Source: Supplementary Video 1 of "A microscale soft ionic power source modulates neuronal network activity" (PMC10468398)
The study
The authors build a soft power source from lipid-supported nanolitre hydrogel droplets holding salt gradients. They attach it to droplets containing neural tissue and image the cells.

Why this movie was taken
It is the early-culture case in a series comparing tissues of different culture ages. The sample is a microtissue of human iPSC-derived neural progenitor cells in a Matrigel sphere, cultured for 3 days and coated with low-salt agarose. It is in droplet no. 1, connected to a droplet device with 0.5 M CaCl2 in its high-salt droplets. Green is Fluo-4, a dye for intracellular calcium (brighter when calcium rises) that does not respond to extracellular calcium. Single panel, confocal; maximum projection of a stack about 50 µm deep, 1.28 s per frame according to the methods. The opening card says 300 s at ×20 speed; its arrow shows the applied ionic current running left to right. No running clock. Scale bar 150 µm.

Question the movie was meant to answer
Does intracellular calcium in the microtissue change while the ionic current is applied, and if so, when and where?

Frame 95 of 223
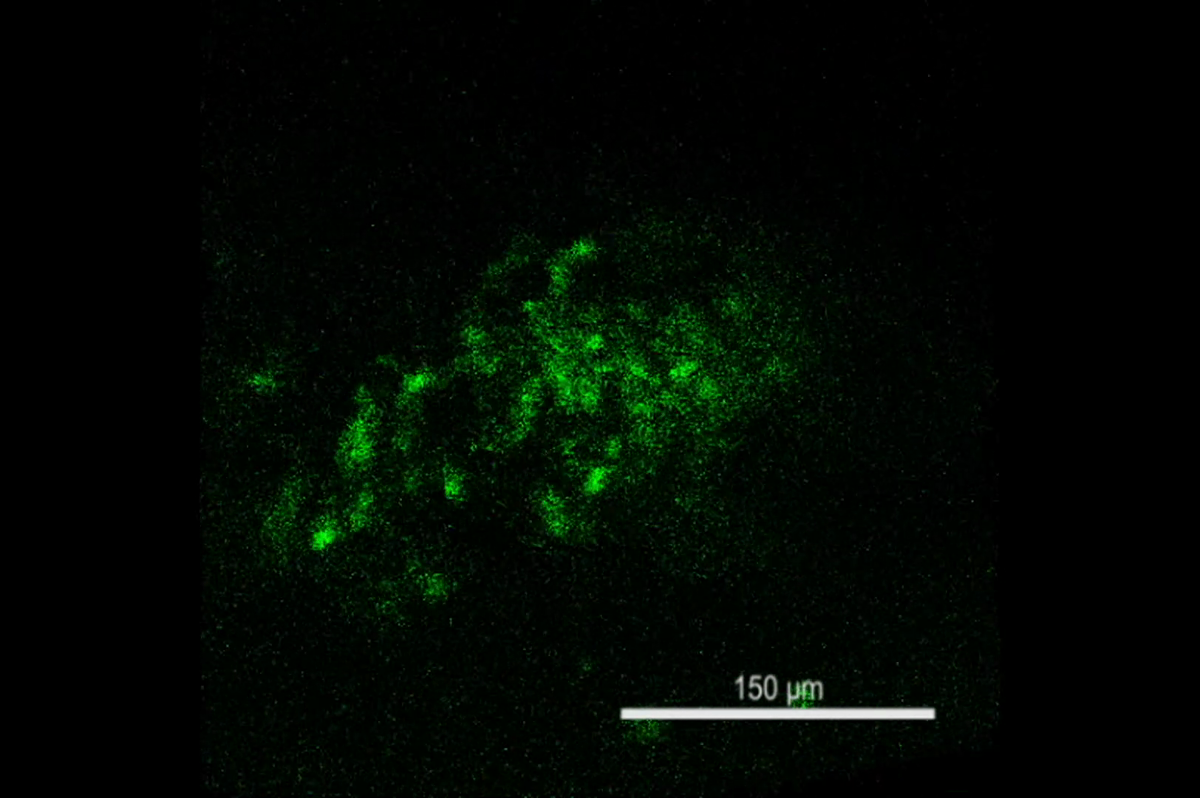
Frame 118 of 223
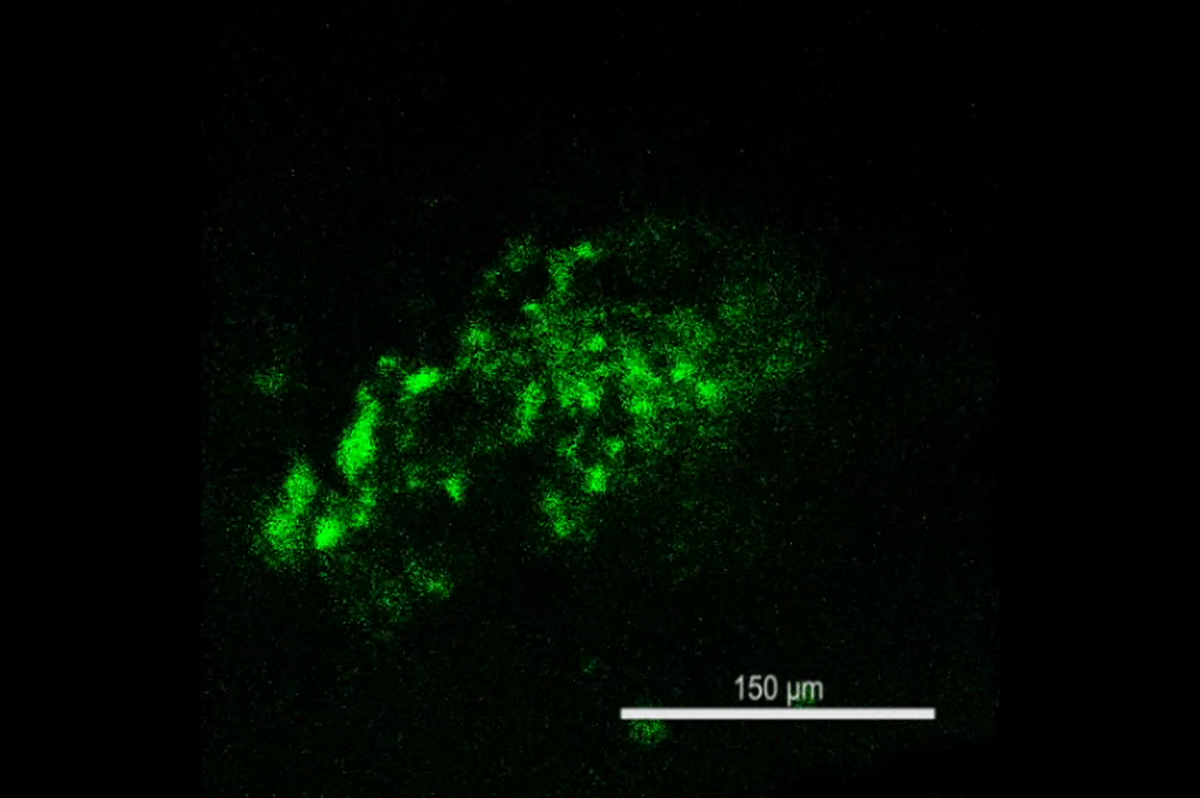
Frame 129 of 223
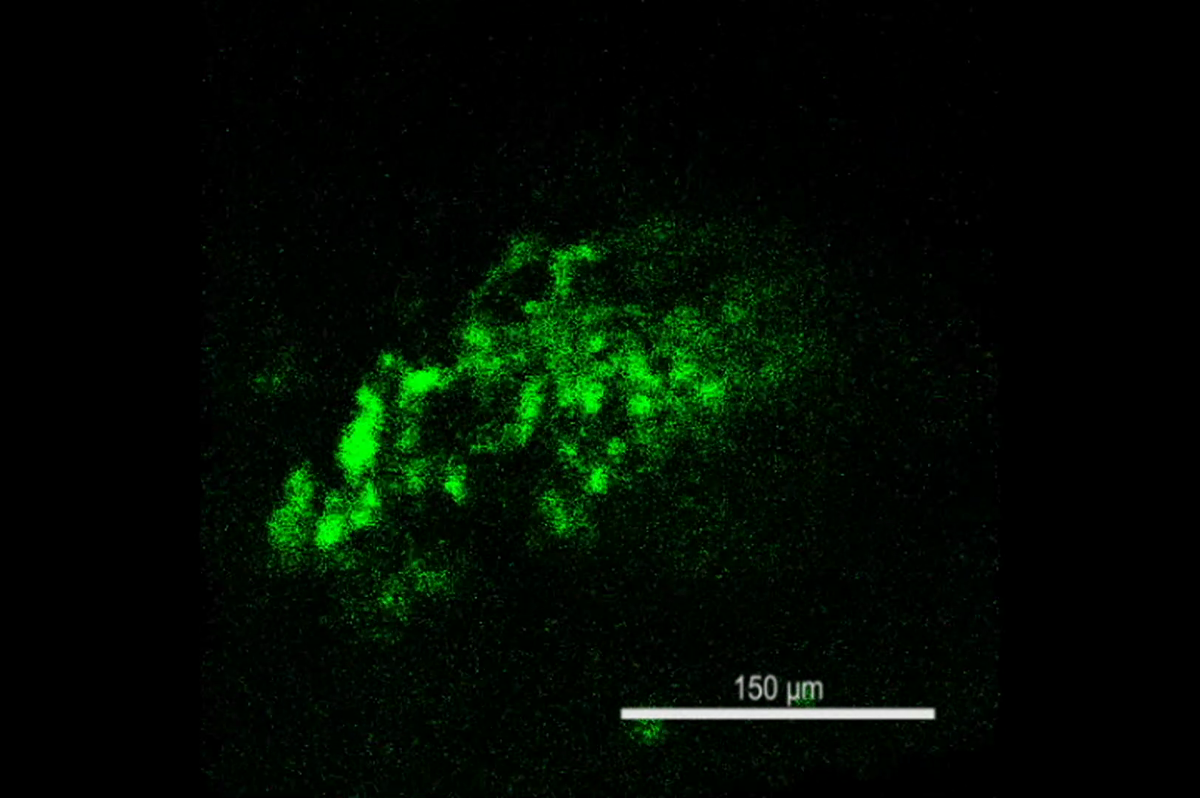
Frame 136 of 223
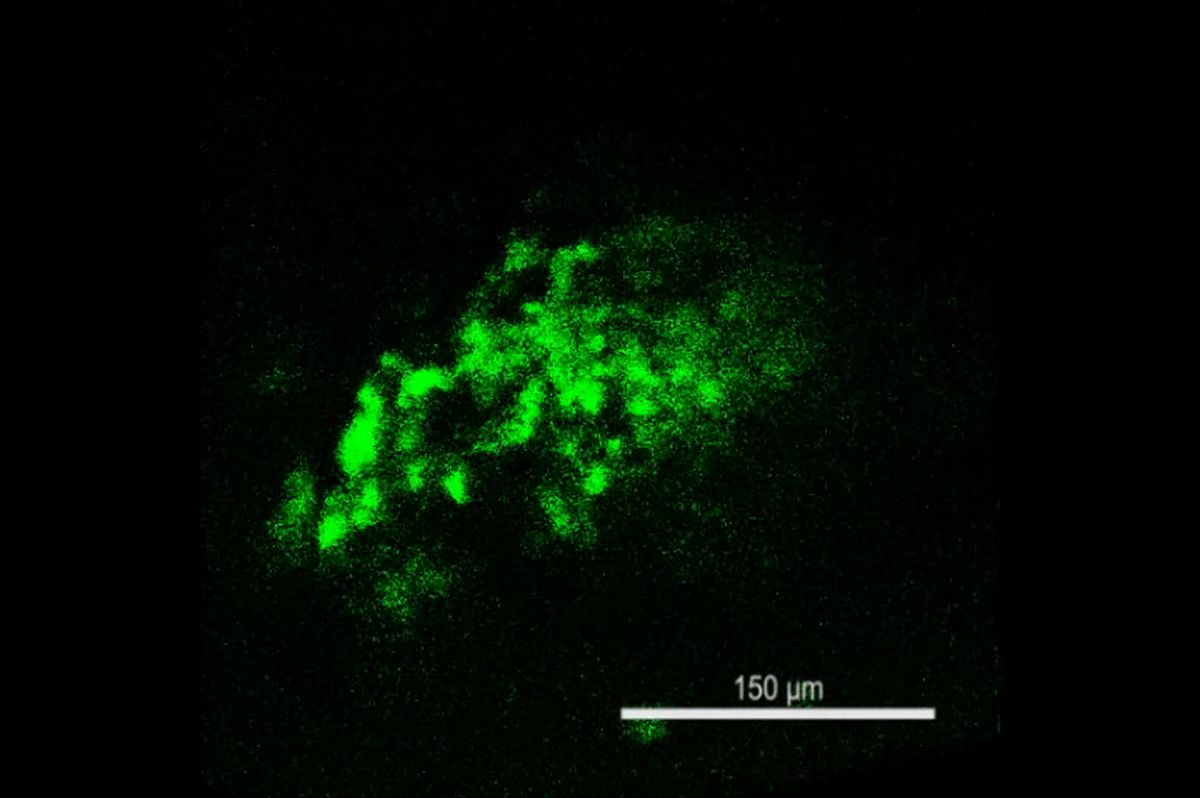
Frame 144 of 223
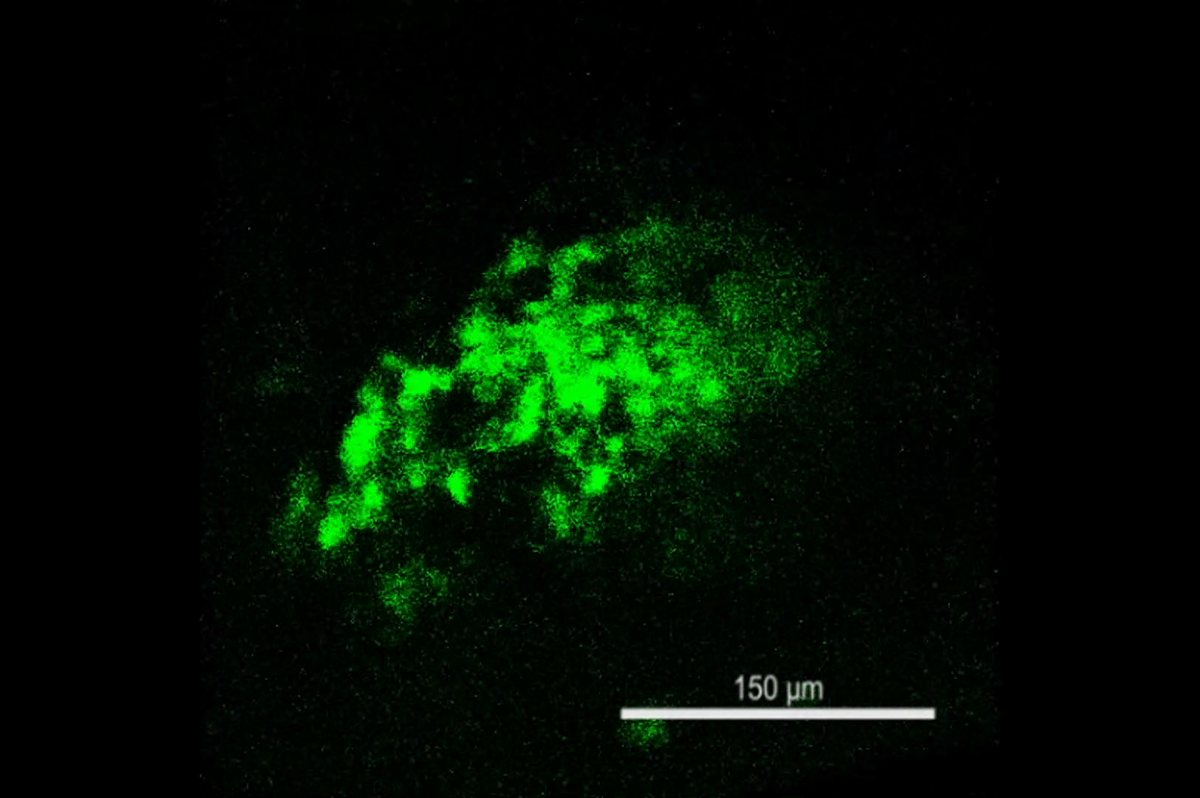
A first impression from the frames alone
Slow calcium front runs with the current, and the decline follows in the same order. Fluo-4 rises first in the upstream cells (about frames 95-118), then the core (about 129-144), then the downstream side (about 144-184). The fall broadly repeats that order, and upstream cells drop while downstream cells still climb. At about 1.6 s per frame this is roughly 3 µm/s, below the astrocyte wave speeds cited in the notes. A field acting on all cells at once would not by itself give this order. Calcium or other ions carried or diffusing from the source, slow paracrine relay, or graded thresholds could. Diffusion and drift predict different shapes: diffusion slows with distance, while drift or regenerative relay keeps a steady speed.

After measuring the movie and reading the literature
Slow calcium wave follows applied ionic current
In one young clump of human neural progenitor cells, a calcium glow sweeps slowly from the current-inflow side to the far side and fades in the same order, as the source paper already shows; behind it nearly all measured inflow-side spots end darker than they started.

The ordering is real in this one tissue, but the paper already reports the wave, and nothing available here tests its cause: there is no reversed-current, NaCl or drug movie and no raw stack.

Seen. Fluo-4 brightens first near the current inflow, then in the core, then on the far side, and fades in the same order: 8 of 8 position bins for half-rise and peak, 6 of 6 measurable for half-fall. Upstream tissue peaks near frame 123 and the far side near 192. Sixty-one bright spots agree (rho 0.70 rise, 0.91 peak, 0.86 fall in the 56 that fell); correction for about 9 µm of apparent motion and shuffling do not remove the order. Speed is about 2.4 µm/s for half-rise and 1.9 µm/s for peak and fall, if the clip lasts 300 s. The one other movie, day 17, shows a weaker left-to-right rise (5 of 5 bins, but R2 0.22) and no fall.

Inferred. A field acting equally and at once would not give these delays. The first reader's shape test does not decide: linear and square laws fit equally. The rise lengthens from 13 to 40 frames along the path, which favours a spreading stimulus over a constant-shape relay, but scatter and truncation may contribute. Against simple transport, half-rise does not slow with distance, and a weak early rise is nearly tissue-wide. The paper's controls show no response to CaCl2 without current and a similar slower wave under current in Ca-free gel. Current is therefore needed, and calcium from the device is not. The wave is slower than astrocyte waves (9-23 µm/s) and spreading depression (about 65 µm/s).

Already published. The legend describes the directional spread; Fig. 4d-f plots the moving band and its centre; Supp. Fig. 14 gives speeds (its panels could not be opened). Fading upstream cells are visible in Fig. 4d. The nearest paper is therefore the source itself.

Left over. Upstream spots end below their starting level in 19-20 of 20 ROIs of the upstream third, at about 0.3 of the start, while far-side tissue stays above. Against a purely cellular cause, empty areas on the left also dim and those on the right brighten, and one upstream spot stays bright. Reported viability and recovery argue against widespread death. Dye loss, quenching, bleaching, focus or a true calcium fall remain open; a calcium-insensitive dye and raw stacks would settle it.

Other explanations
1. Regenerative calcium release, the paper's own model (Supp. Note 5). For: half-rise speed roughly steady. Against: broadening and slower peak speed downstream, though scatter, blur and truncation could cause part of it. Not tested by drugs here. Likelihood 0.25.
2. Graded threshold or a field with shared onset. For: weak tissue-wide early rise. Against: peak delay of about 70 frames, and upstream falling while downstream rises. Likelihood 0.2.
3. Focus or tilt sweep, or motion. For: about 9 µm apparent motion; background beside the tissue changes too; no raw stacks. Against: cells keep place and shape while brightening several-fold, one upstream spot stays bright, and motion correction leaves the order. Likelihood 0.05 for the order; it may add to the upstream darkening.
4. Bleaching. Against: the fall is staggered and downstream rises under the same light. For: a few left-edge tiles fade from the start. Likelihood 0.03 for the order.
5. Dye loss, quenching by suppressor dye, or damage as the cause of the sub-baseline ending only. For: 19-20 of 20 upstream ROIs end below start. Against: about 85% viability, stated recovery after each cycle, and the background dimming on the same side. Likelihood 0.3; a true calcium fall, bleaching, focus change or shading shares the rest. No second dye, so untested.

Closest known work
Nearest: PMC10468398 (source, opened): same movie, same directional wave, with a speed analysis. What is left as new is only description: the fall's order measured, the broadening, and the sub-baseline upstream ending.
PMC5640625 (opened; cited by the source): astrocyte waves, 22.6 µm/s near and 9.3 µm/s far, the far part carried by diffusing ATP without regeneration. Same idea of a slow extracellular messenger; 4-10 times faster, mechanically started, astrocytes.
PMC4701926 (opened): laser-evoked, ATP-receptor-dependent waves in embryonic cortex, 119 µm/s; much faster, no applied current.
PMC7393358 (opened): cortical spreading depression, 3.9 mm/min (about 65 µm/s); far faster.
PMC4466259 (not opened, abstract only): a 115 V/m DC field depolarises neural precursors and their migration needs extracellular calcium; no calcium wave in the opening.

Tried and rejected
Motion as the source of the order (corrected; order survives). Chance ordering (shuffles). Bleaching or global fade for the order (fall is staggered). Saturation (at most about 0.3% of pixels). Telling diffusion from drift or relay by fit: inconclusive, not a rejection of any. Opening Supp. Fig. 14 panels: refused. Literature searches found nothing closer than the source, a limited search of titles and abstracts.

